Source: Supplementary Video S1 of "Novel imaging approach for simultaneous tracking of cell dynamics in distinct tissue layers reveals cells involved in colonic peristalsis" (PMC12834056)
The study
The authors pin flat sheets of mouse gut muscle, mucosa removed, over a piezo bender that lifts part of the sheet, so that a spinning-disk confocal microscope sees two tissue depths side by side in one field of view.

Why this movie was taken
It applies the method to live colon around a colonic migrating motor complex (CMMC), a propulsive motor pattern. Kit-iCre-GCaMP6f/Acta2-RCaMP1.07 mice carry a green calcium sensor in interstitial cells of Cajal (ICC) and a red one in smooth muscle cells (SMC); both brighten when calcium rises. Two cameras record simultaneously. Panels, left to right, in display colours: myenteric ICC (ICC-MY, green), intramuscular ICC (ICC-IM, cyan), longitudinal muscle (SMC-L, red), circular muscle (SMC-C, orange). ICC-MY and SMC-C share one layer, ICC-IM and SMC-L the other; the paper is inconsistent in naming the second layer. Calcium traces for the four are drawn below. Printed clock 0.03 to 39.63 s; scale bar 30 µm.

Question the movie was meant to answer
Does calcium change in each of the four cell types, when, and how do their patterns compare?

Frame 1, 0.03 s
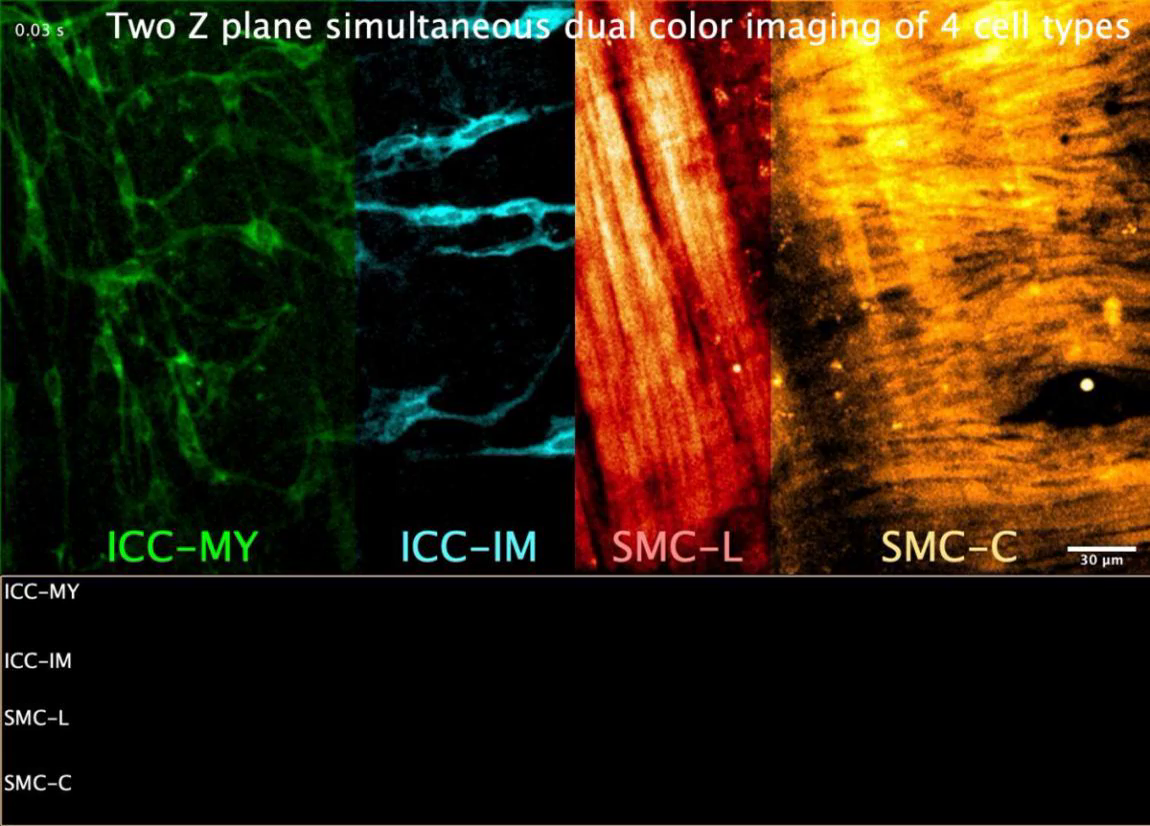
This is the motor apparatus of the mouse colon: two sheets of smooth muscle laid crosswise, with interstitial cells of Cajal (ICC) running between and within them. In earlier work, ICC release calcium from internal stores and open Ano1 chloride channels. The resulting depolarization spreads through gap junctions to muscle, where L-type channels admit the calcium that drives contraction. During a CMMC, enteric neurons coordinate this machinery, exciting or inhibiting both ICC and muscle. The experiment asks whether and when calcium changes in each of the four cell types, using GCaMP6f in ICC and RCaMP1.07 in muscle.

The ICC-MY form a loose web of branching cells around open spaces, some probably occupied by myenteric ganglia. The ICC-IM are slender and elongated, and they lie nearly parallel to the circular fibers and across the longitudinal ones, which suggests they belong to circular muscle. The longitudinal cells are packed in straight bundles, while the circular fibers bend around a lens-shaped gap.

Both reporters already glow, but one frame cannot separate resting calcium from a rise: the brighter circular muscle patches could reflect expression or focal depth. The traces are still empty, so whether a CMMC is under way remains open.

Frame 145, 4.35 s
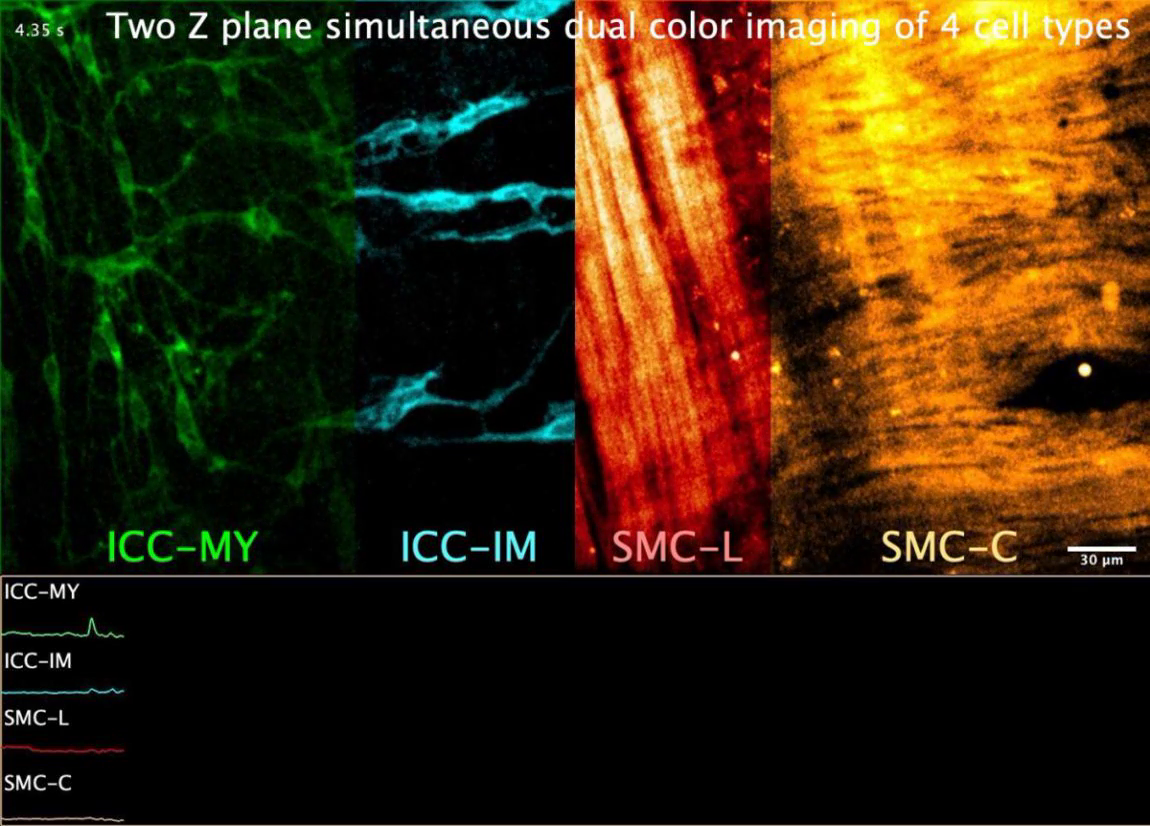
The ICC-MY network is already firing as a unit: at about 3.1 s GCaMP6f flashes through cell bodies and processes across the whole visible web, then fades within about 0.3 s. A weaker flash follows near 3.8 s, strongest in the cells farthest from the ICC-IM border. The tissue moves only about 1 µm between 3.0 and 3.6 s, so these are true calcium rises. The drawn trace shows a small blip for the first and almost nothing for the second, so it probably samples only a few cells.

Longitudinal muscle responds. Its RCaMP rises about 7% with the first flash and 12% with the second, each time within 0.1 to 0.2 s, and decays over roughly 0.7 s. Circular muscle stays within about 1%, and most long ICC-IM barely change. Recruitment of the whole web within 0.1 s fits shared excitatory motor input, although fast conduction between ICC could do the same.

All layers then slide about 3 to 4.5 µm along the longitudinal fibers, mostly after 3.6 s, keeping their spacing. Because the slide follows the second calcium rise, longitudinal contraction here and nearby probably contributes, rather than pull from outside alone.

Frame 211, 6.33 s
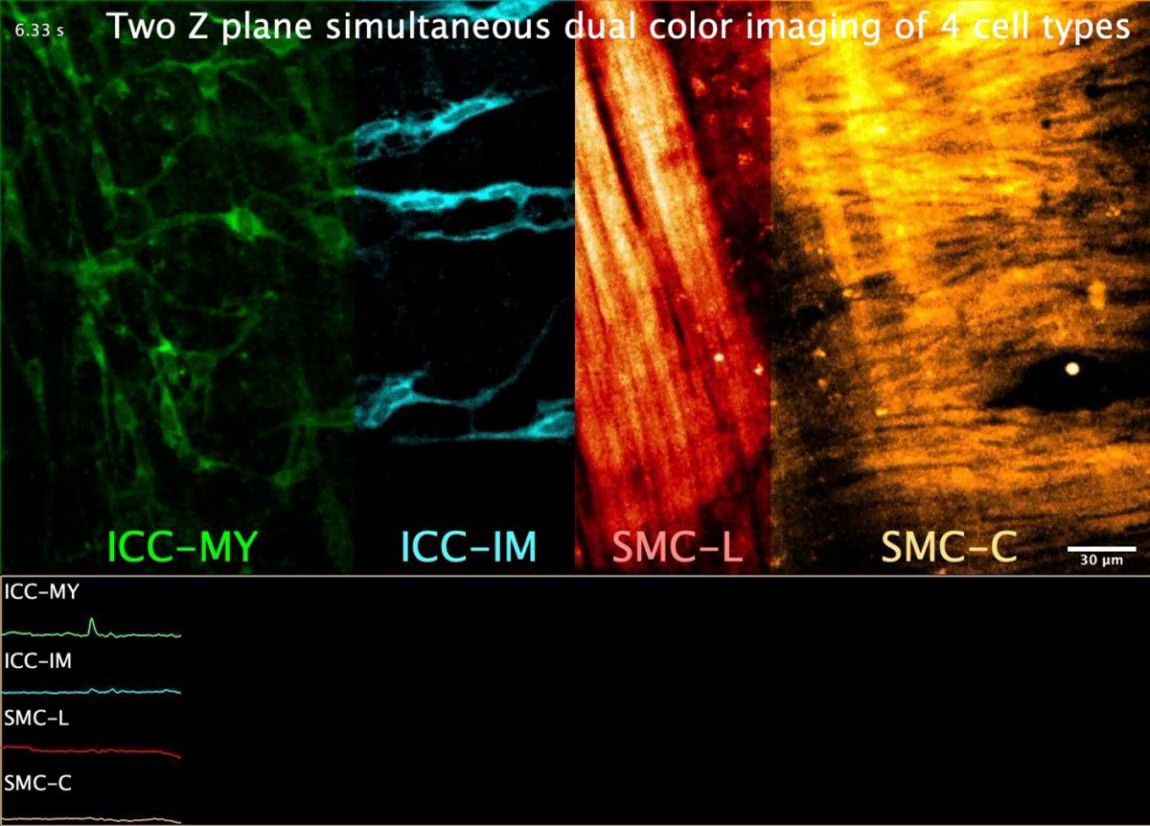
The muscle sheet is now being pulled along the circular fibers, at right angles to its earlier shift, while neither muscle layer shows a calcium rise. The tissue barely moves until about 5.4 s, then slides with increasing speed, carrying ICC and both muscle layers roughly 5 to 7 µm the same way. Landmarks in the circular layer keep nearly the same spacing, so this looks more like passive towing than local shortening, probably by circular muscle contracting outside the field.

The longitudinal RCaMP trace falls after about 6 s, and the circular trace dips slightly. Inhibitory motor neurons could be lowering muscle calcium, as other work describes ahead of propulsive contractions, but bundles leaving the measured region or focal plane would give the same drop. The blurring of the ICC-MY network favours at least some change of depth.

ICC-MY do not repeat their transient and ICC-IM only ripple faintly, so no sustained ICC activation accompanies this movement.

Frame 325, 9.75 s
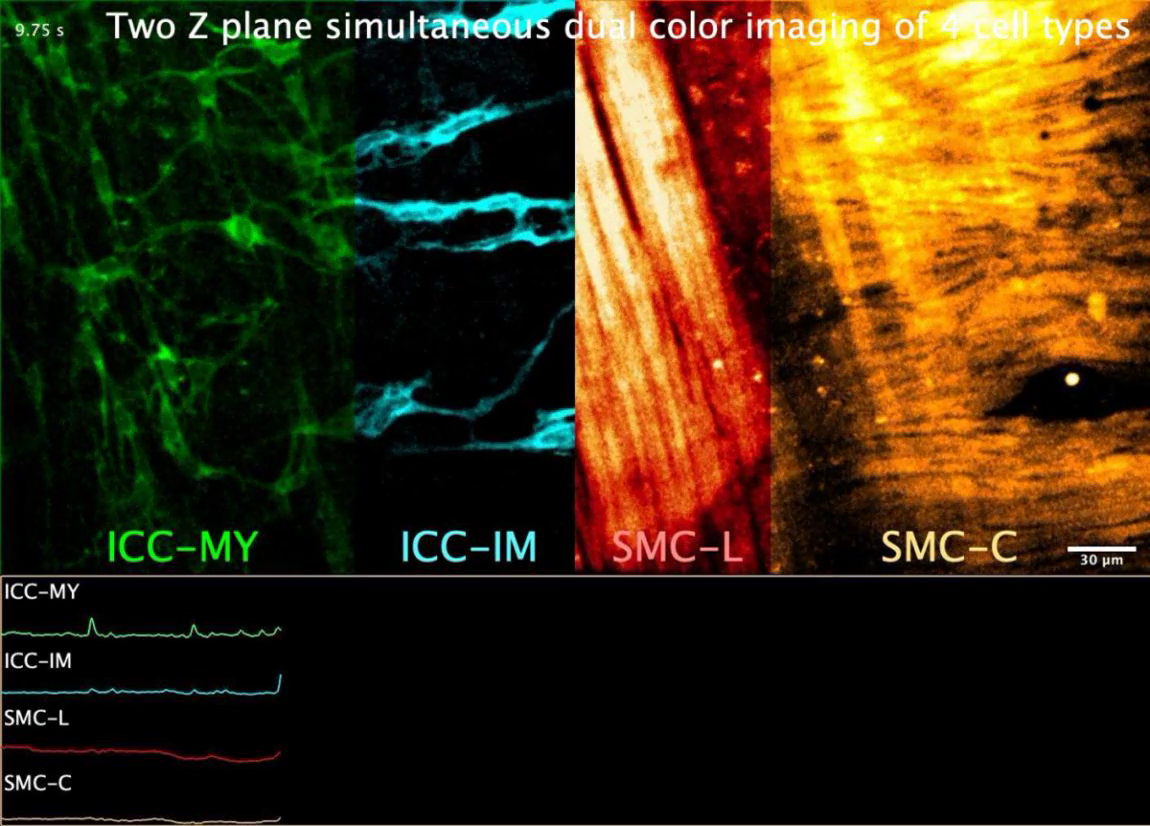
The ICC-MY web keeps firing and, at the end of this interval, excitation reaches all four cell types. GCaMP6f flashes through most of the web at 6.7 s, weakly at 7.3 s, and again at 8.3, 9.0 and 9.55 s, so ICC-MY are active roughly every 0.6 to 1 s. Most of these flashes leave muscle unchanged, but the weak one at 7.3 s comes with a brief longitudinal RCaMP rise of about 14%. The size of an ICC-MY flash therefore does not predict whether muscle responds.

The last event is much larger. Longitudinal RCaMP and ICC-MY calcium are already rising at 9.48 s; ICC-IM and circular muscle follow from about 9.57 s. By 9.75 s longitudinal calcium is roughly 30% up and circular about 5%, and ICC-IM brighten along their length, including a thin connecting process. The cells stay sharp, so these are mostly true rises.

Near-simultaneous onset fits excitatory motor neurons reaching ICC and muscle together. ICC relaying to muscle through gap junctions remains possible, but longitudinal muscle turning up before ICC-IM argues against ICC-IM as its driver here.

The sheet meanwhile rocks 3 to 5 µm back and forth along the circular fibers and drifts a similar distance lengthwise.

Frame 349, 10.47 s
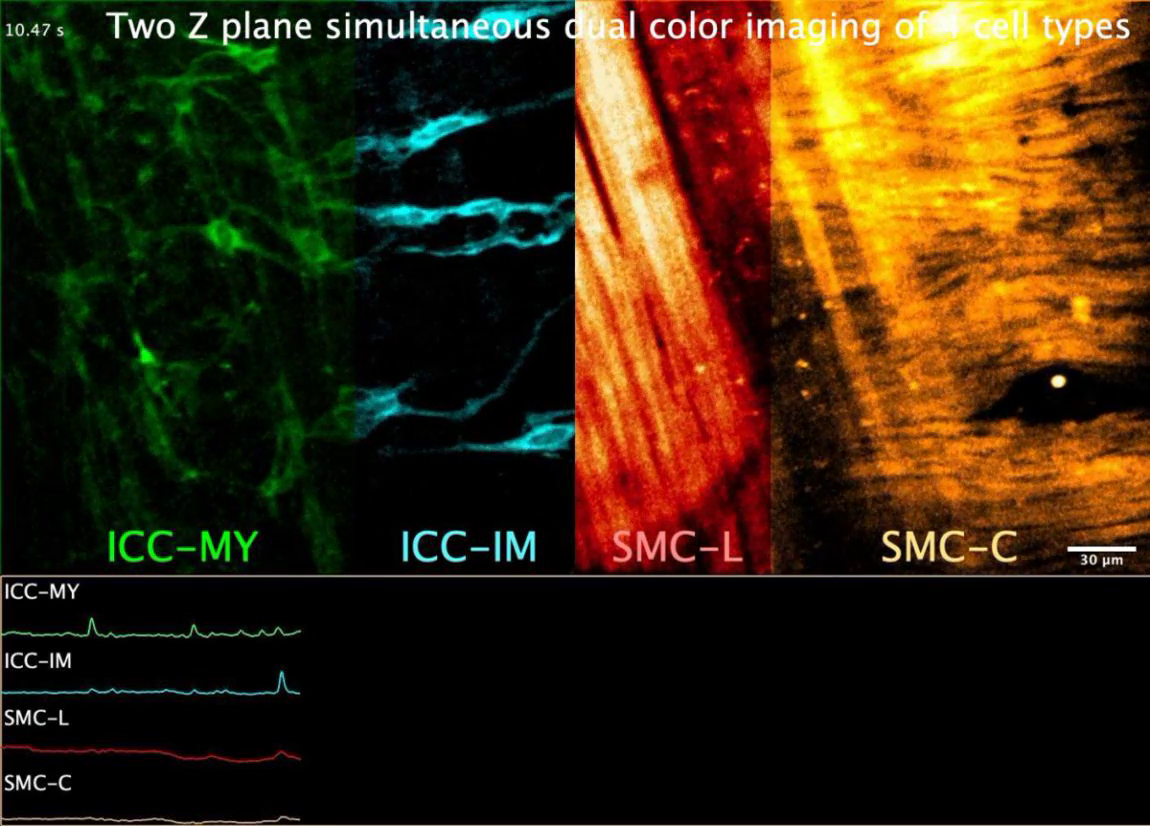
The excitation that began just before 9.75 s peaks and clears as a single brief pulse. ICC-IM peak near 9.75 s and are back at baseline by about 10.0 s, their processes dimming and thinning. Longitudinal RCaMP peaks at almost the same time, then decays more gradually and is still above its earlier level at 10.47 s, while circular muscle shows only a small, broad bump. A short volley from excitatory motor neurons, followed by calcium clearance, would fit. One pulse cannot say whether more will follow, so whether a CMMC is starting remains open.

ICC-MY add no new flash after the one that accompanied this pulse. Their web blurs unevenly as different processes enter focus, so the slight late rise of their trace is hard to trust.

The tissue slides roughly 6 to 9 µm along the circular fibers, mostly as calcium falls. Smooth muscle force lags calcium, because myosin must first be phosphorylated, so this pulse may contribute. However, all layers move together without clear local shortening, so towing by muscle outside the field remains likelier.

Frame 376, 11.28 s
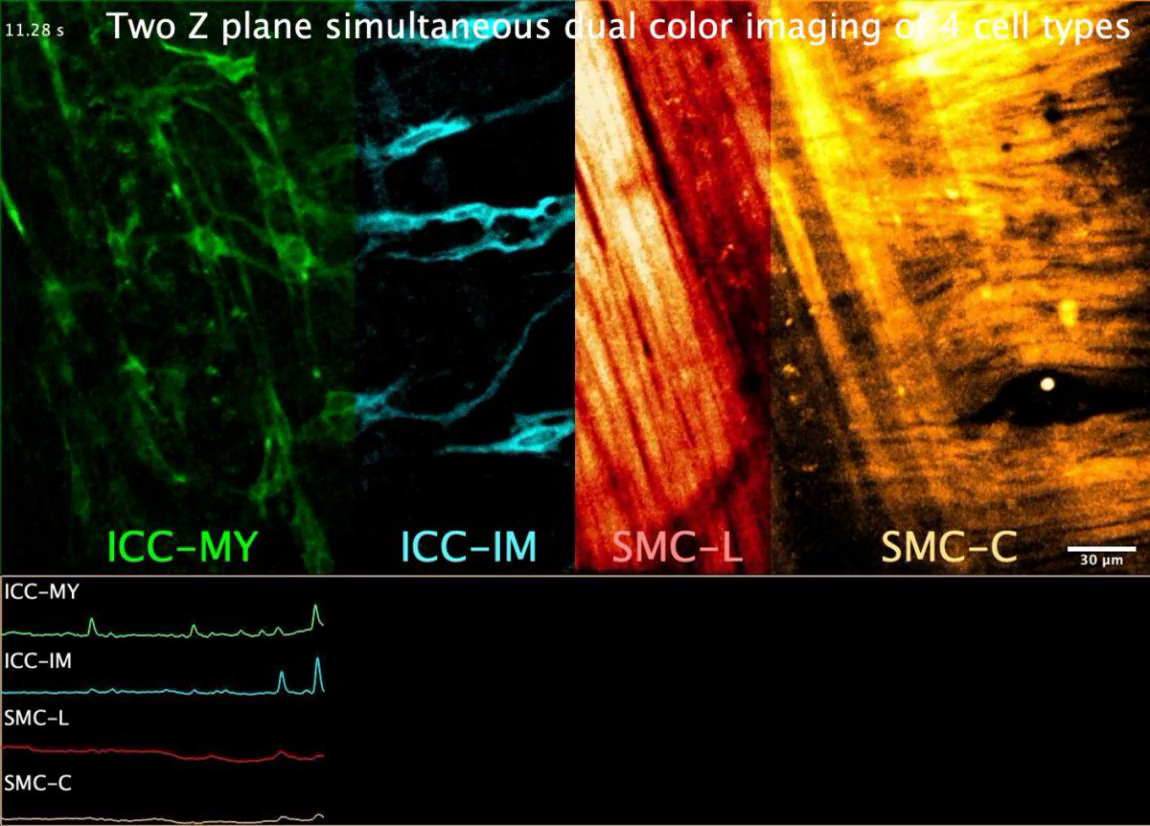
The pulse near 9.8 s was not isolated: about 1.2 s later a second one recruits both ICC populations more strongly. GCaMP6f flashes through cell bodies and fine processes across most of the visible ICC-MY web between 10.83 and 10.92 s, fading by 11.1 s. ICC-IM brighten along their full length and peak about 0.1 s later, near 11.0 s, far more strongly than in the first pulse, before falling quickly.

ICC-MY have fired as a network several times already; the new element is that ICC-IM join them fully. Shared input from excitatory motor neurons could explain the near-synchrony. The slight ICC-MY lead might reflect conduction between ICC, but it is too short to establish direction. In other work, enteric neurons fire repetitively at about 2 Hz during propulsion [PMC8355373]; two pulses 1.2 s apart are not yet that rhythm.

Longitudinal RCaMP steps up again by about 20%, from a level that had not fully recovered. Circular muscle adds only about 5%, so its excitation may remain mostly subthreshold for calcium entry.

The sheet was already sliding before the flash and moves roughly 5 to 8 µm along the circular fibers, so this pulse did not start that motion.

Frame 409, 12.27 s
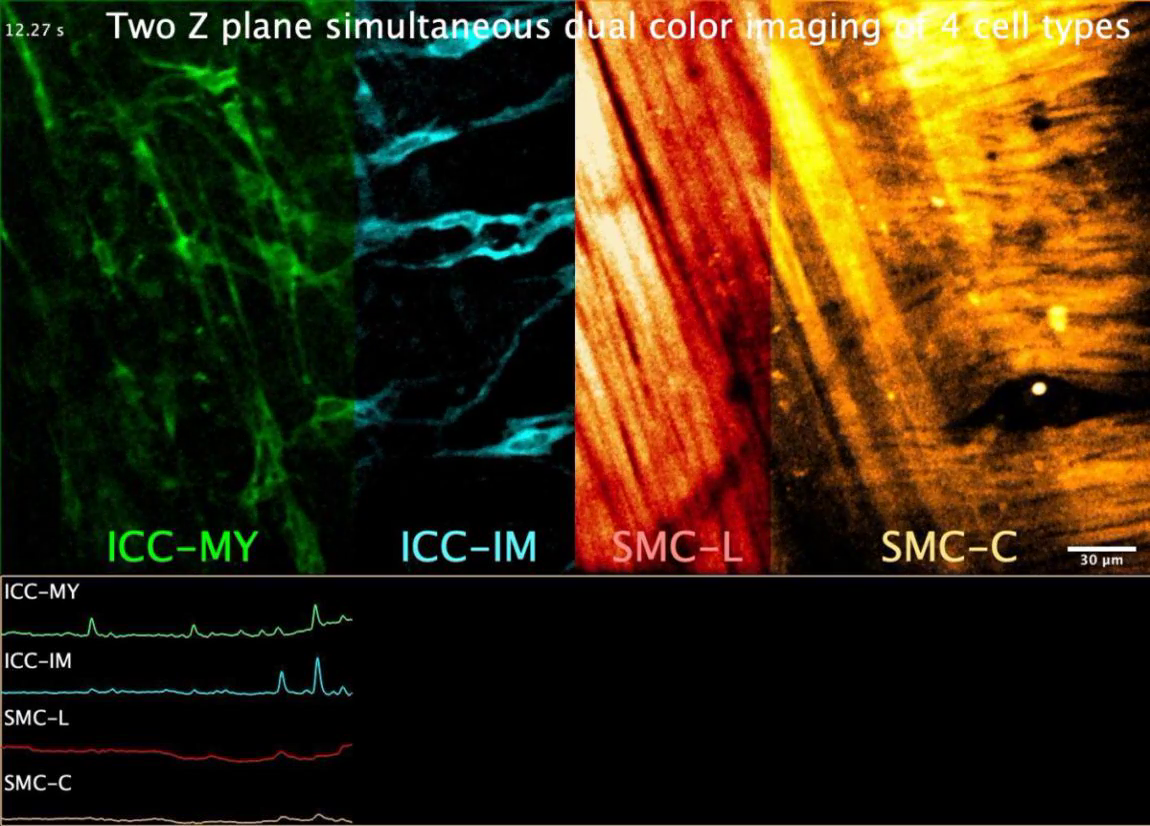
A third pulse, near 11.85 s, excites longitudinal muscle strongly while circular muscle barely responds, so the two layers diverge. In longitudinal bundles followed as they move, RCaMP jumps by about a third, more than in either earlier pulse, then loses roughly half of that by 12.3 s. The drawn longitudinal trace instead climbs and holds, probably because more bundles slide into the measured region. Bands running parallel to them in the circular panel, probably longitudinal muscle in view, also broaden, while the circular fibers beyond them change by only 1 to 2%.

Both ICC types fire in step with this pulse but weakly, ICC-IM by about a quarter on average and ICC-MY in scattered cells of a web that is blurring. Longitudinal muscle thus responds most when ICC respond least, which fits motor neurons exciting that layer directly better than relay through ICC.

The pulse follows the second by about 0.9 s; the first two were about 1.2 s apart, hinting that neural volleys are quickening.

The tissue keeps sliding along the circular fibers, by about 4 µm at one end of the field and 6 to 7 µm at the other. ICC-MY and muscle at the same level move alike, so the sheet is shearing rather than the layers separating.

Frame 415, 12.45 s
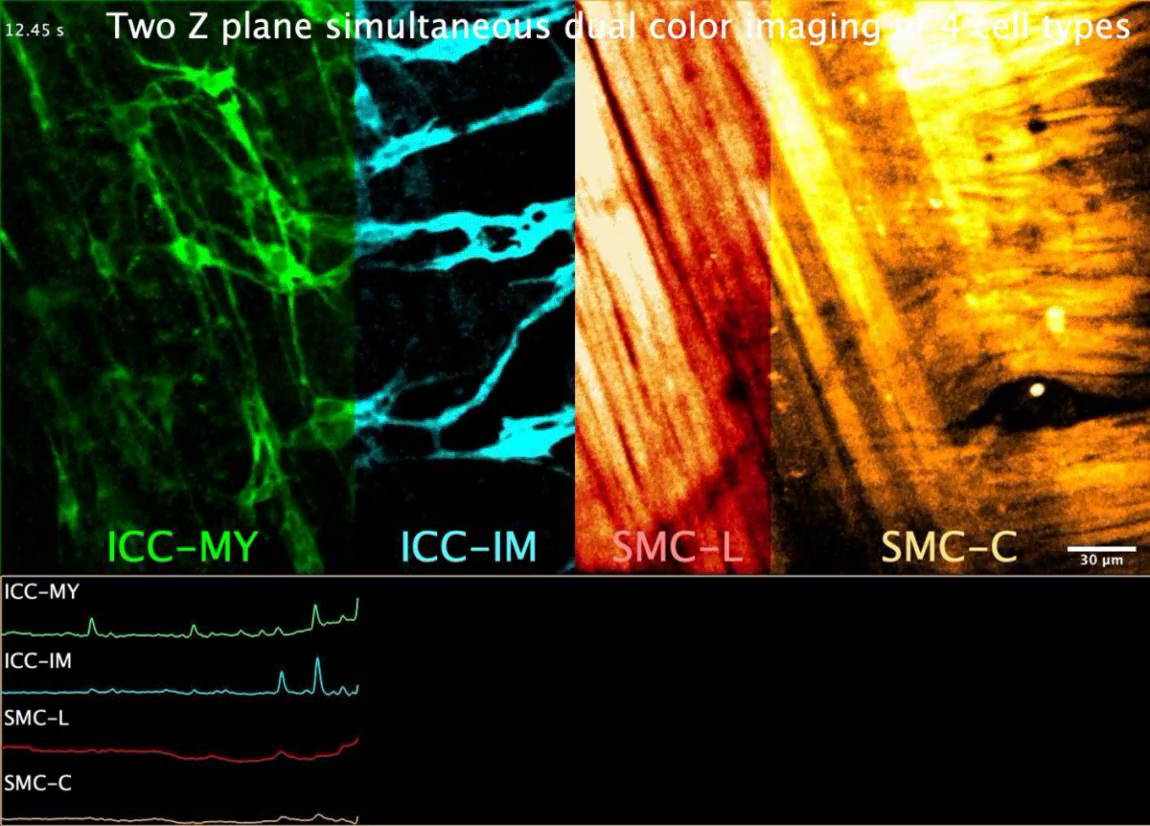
A fourth excitation now recruits all four cell types, with ICC-MY slightly ahead. At 12.36 s GCaMP6f has already reached about two thirds of its rise in ICC-MY, and several cells are at their peak, while ICC-IM and both muscle layers have made only a fifth to a third of theirs. By 12.45 s the signal has spread through more of the ICC-MY web, ICC-IM have lit up along their full length, and RCaMP has risen sharply in both muscles. The tissue shifts only 1–2 µm and the cells stay in register, so these are mostly true calcium rises.

Both ICC types carry the same sensor, so their lag is probably real, but it is shorter than 0.1 s. ICC-MY could be passing excitation onward, or motor neurons could reach or activate them sooner. Muscle timing is harder to compare because RCaMP has different kinetics.

Circular fibers themselves now brighten, by nearly a fifth, so the divergence between muscle layers was brief. This event begins about 0.6 s after the third pulse, and the earlier gaps were 1.2 and 0.9 s, so volleys are quickening.

